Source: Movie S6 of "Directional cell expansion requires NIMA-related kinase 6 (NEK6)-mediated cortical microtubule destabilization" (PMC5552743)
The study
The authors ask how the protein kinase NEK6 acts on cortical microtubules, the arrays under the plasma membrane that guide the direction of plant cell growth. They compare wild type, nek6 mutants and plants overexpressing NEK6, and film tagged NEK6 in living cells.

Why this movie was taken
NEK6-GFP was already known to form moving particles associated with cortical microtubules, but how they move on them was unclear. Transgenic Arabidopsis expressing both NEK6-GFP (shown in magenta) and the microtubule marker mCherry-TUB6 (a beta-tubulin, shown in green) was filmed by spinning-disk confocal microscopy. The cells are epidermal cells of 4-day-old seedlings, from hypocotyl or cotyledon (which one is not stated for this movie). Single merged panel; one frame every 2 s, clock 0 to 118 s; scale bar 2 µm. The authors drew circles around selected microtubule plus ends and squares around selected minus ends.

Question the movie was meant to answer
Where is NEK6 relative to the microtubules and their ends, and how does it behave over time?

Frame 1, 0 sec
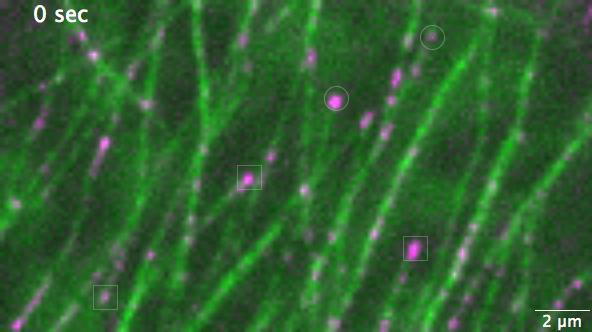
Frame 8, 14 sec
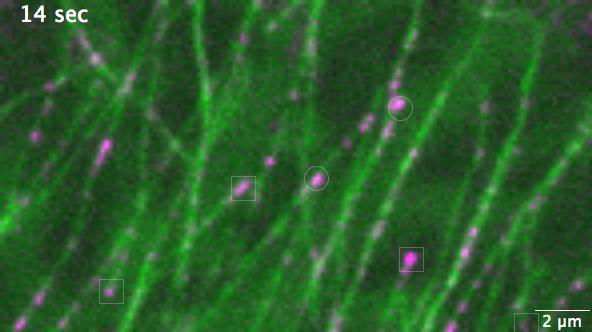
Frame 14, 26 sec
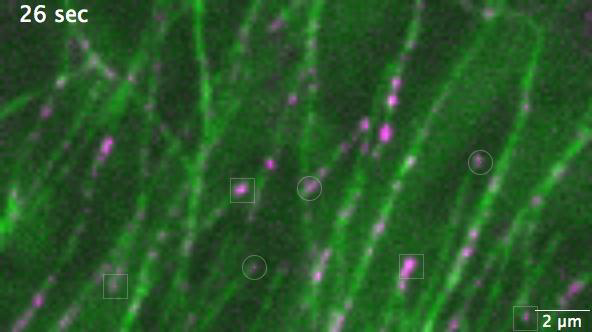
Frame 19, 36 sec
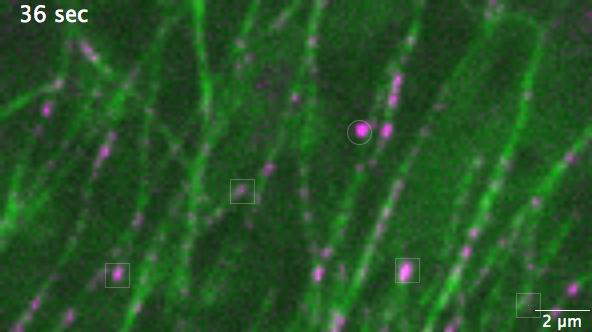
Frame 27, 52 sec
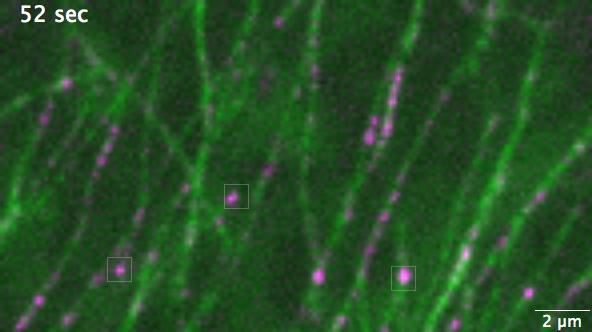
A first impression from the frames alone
Loaded shrinking plus ends stop at NEK6 sites that already existed, often at crossings or convergences. Seen: the four strongest tip-following particles that halt (about 14, 20, 36 and 92 s) do so beside NEK6 spots present before they arrived, mostly where filaments cross or converge. The convergence patch is visible at 0 s, moves little if at all over 118 s, and receives a tip at about 92 s. Tips with little NEK6 were not seen to end at such bright sites before their marks ended. Known: crossings in plant arrays are sites of severing and of altered end dynamics, and CLASP-like lattice patches can promote rescue in other systems. Inference: NEK6-rich contacts could be rescue or end-capture sites. Alternatively, each stop is where the microtubule's own minus end or bundle partner lies. At 20 s tubulin seemed to keep disappearing ahead, so that stop may be release rather than rescue.

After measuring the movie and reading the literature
Kinase-loaded shrinking ends stop at kinase spots, without rescue
In this plant-cell movie, kinase particles riding on shrinking microtubule ends made four stops at or near kinase spots that were already there, but none of the four microtubules was seen to regrow from its stop, and the one clear rescue in the movie happened away from any bright spot.

Cortical microtubules in plant cells shrink quickly from their plus ends, and the kinase NEK6 rides on those ends. The first reader saw that the strongest riding particles stop beside NEK6 spots already there, and suggested that such contacts rescue or capture the end. The decisive tests, nek6 mutants and polarity markers, could not be done here.

The stops are real, but the pattern is weaker than stated. I recovered all seven circled plus ends. Three end within 0.3 µm of an earlier bright NEK6 spot. The fourth claimed stop is 0.6 µm short of one, where its filament meets a diagonal filament. Three of seven against random points on microtubules gives P = 0.051, on events chosen afterwards, and bundles are rich in spots. Two of the four stops belong to one particle followed along two filaments. That is the event the authors plot in Figure 5a-c, where they say NEK6 is often transferred from one shrinking microtubule to another.

The rescue idea is not supported. After 0 of 4 stops did the vacated track refill with tubulin within the movie. The same measurement finds a rescue elsewhere: a weakly labelled tip on the right stops near frame 15 and regrows, with no bright spot within 2.5 µm. At the 20 s stop, tubulin loss appears to continue beyond the stopped NEK6 for about 2 µm, though partner filaments blur the front. At the convergence, tubulin at the patch also falls as the tip arrives, but the rise in NEK6 there is no higher than the patch showed earlier without an arrival.

The simplest account is unloading or handover: NEK6 carried on a shrinking end is left on another filament or on an existing spot, and may be picked up by another shrinking end. At the branch and convergence stops the microtubule's own minus end may also lie there. The mechanism is untested.

Other movies are mixed. Of four tips examined in S8 and S9, one stops on an existing patch, and a tubulin edge later advances from it; another filament moves through the same place, so this possible rescue at a patch is ambiguous. In S8 one loaded tip stops and regrows with no patch nearby.

The moss protein CLoG1 also tracks both kinds of shrinking end. The core behaviour is in the source paper. What is left is small: one end, of four stops, that seems to lose its NEK6 and keep shrinking.

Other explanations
1. NEK6-rich contacts are rescue or end-capture sites (about 10 % as a general rule). For: 1 ambiguous S9 event. Against: 0 of 4 S6 stops regrow; the two clear rescues seen (T4 in S6, track A in S8) have no bright patch nearby. Few events: rare rescue at patches is not excluded.

2. The stop is the filament's own minus end or nucleation point (about 50 % for T1 and for T6; compatible with the best explanation). For: the paper shows NEK6 at shrinking minus ends; T1 meets the diagonal in a branch-like way; T6's patch stays at a V. Against for T2: tubulin loss seems to continue. Polarity is not marked.

3. Chance, since spots are dense in bundles (about 25 %). For: P=0.051 post hoc; 35 % of T5's path is near spots. Against: T2 and T6 land within 0.2 µm of long-lived bright patches.

4. Severing at the T1 crossing (about 15 %). For: ends recede both ways after arrival, T3 in frames 11-17 and T5 in 13-20. Against: the lower-left piece was already fading; no cut resolved.

5. Drift, bleaching or annotation artefact (under 3 %).

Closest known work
- PMC5552743 (source, opened): nearest. Same movie; reports NEK6 at intersections and its transfer between shrinking microtubules. What is left as new: one stop (T2) where tubulin loss seems to pass the stopped NEK6, and the mapping of stops to existing spots.
- PMC5944918 (CLoG1, moss, opened): another punctate plant protein that tracks fast and slow depolymerizing ends and not growing ones. In the passages read, no stops at patches and no transfer.
- PMC8211667 (Msd1-Wdr8 and katanin at nucleation sites; opening only): branch sites as natural ends of filaments. No NEK6.
- PMC7280784, PMC3260198 (CLASP repair; GTP-like islands promoting rescue, in vitro; openings only): the rescue-site idea, not seen here.
- PMC10095967 (crossover severing model; opening only). No NEK6.

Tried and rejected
- Nearest-neighbour linking of NEK6 spots gave false hops between static beads; replaced by a transient-only detector with a shuffled-frame control: 11 tracks in S6 against 1-8 shuffled, so short tracks are unreliable. It did recover T1, T2, T4, T5, T6 and T7.
- S7 (1 against 0-2) and S8 (5 against 0-4) counts are near the shuffled level; only the two 7-frame S8 tracks were used.
- The signal rise at T6 as proof of cargo delivery: dropped, since the patch was equally bright at frame 31.
- The T2 step fit at 3.1-3.8 µm picked later brightening, not loss.
- S9's first frames repeat the opening frame, so patches were judged from frame 6.
- Searches for end-trackers or rescue at contacts gave nothing on NEK6 stops.

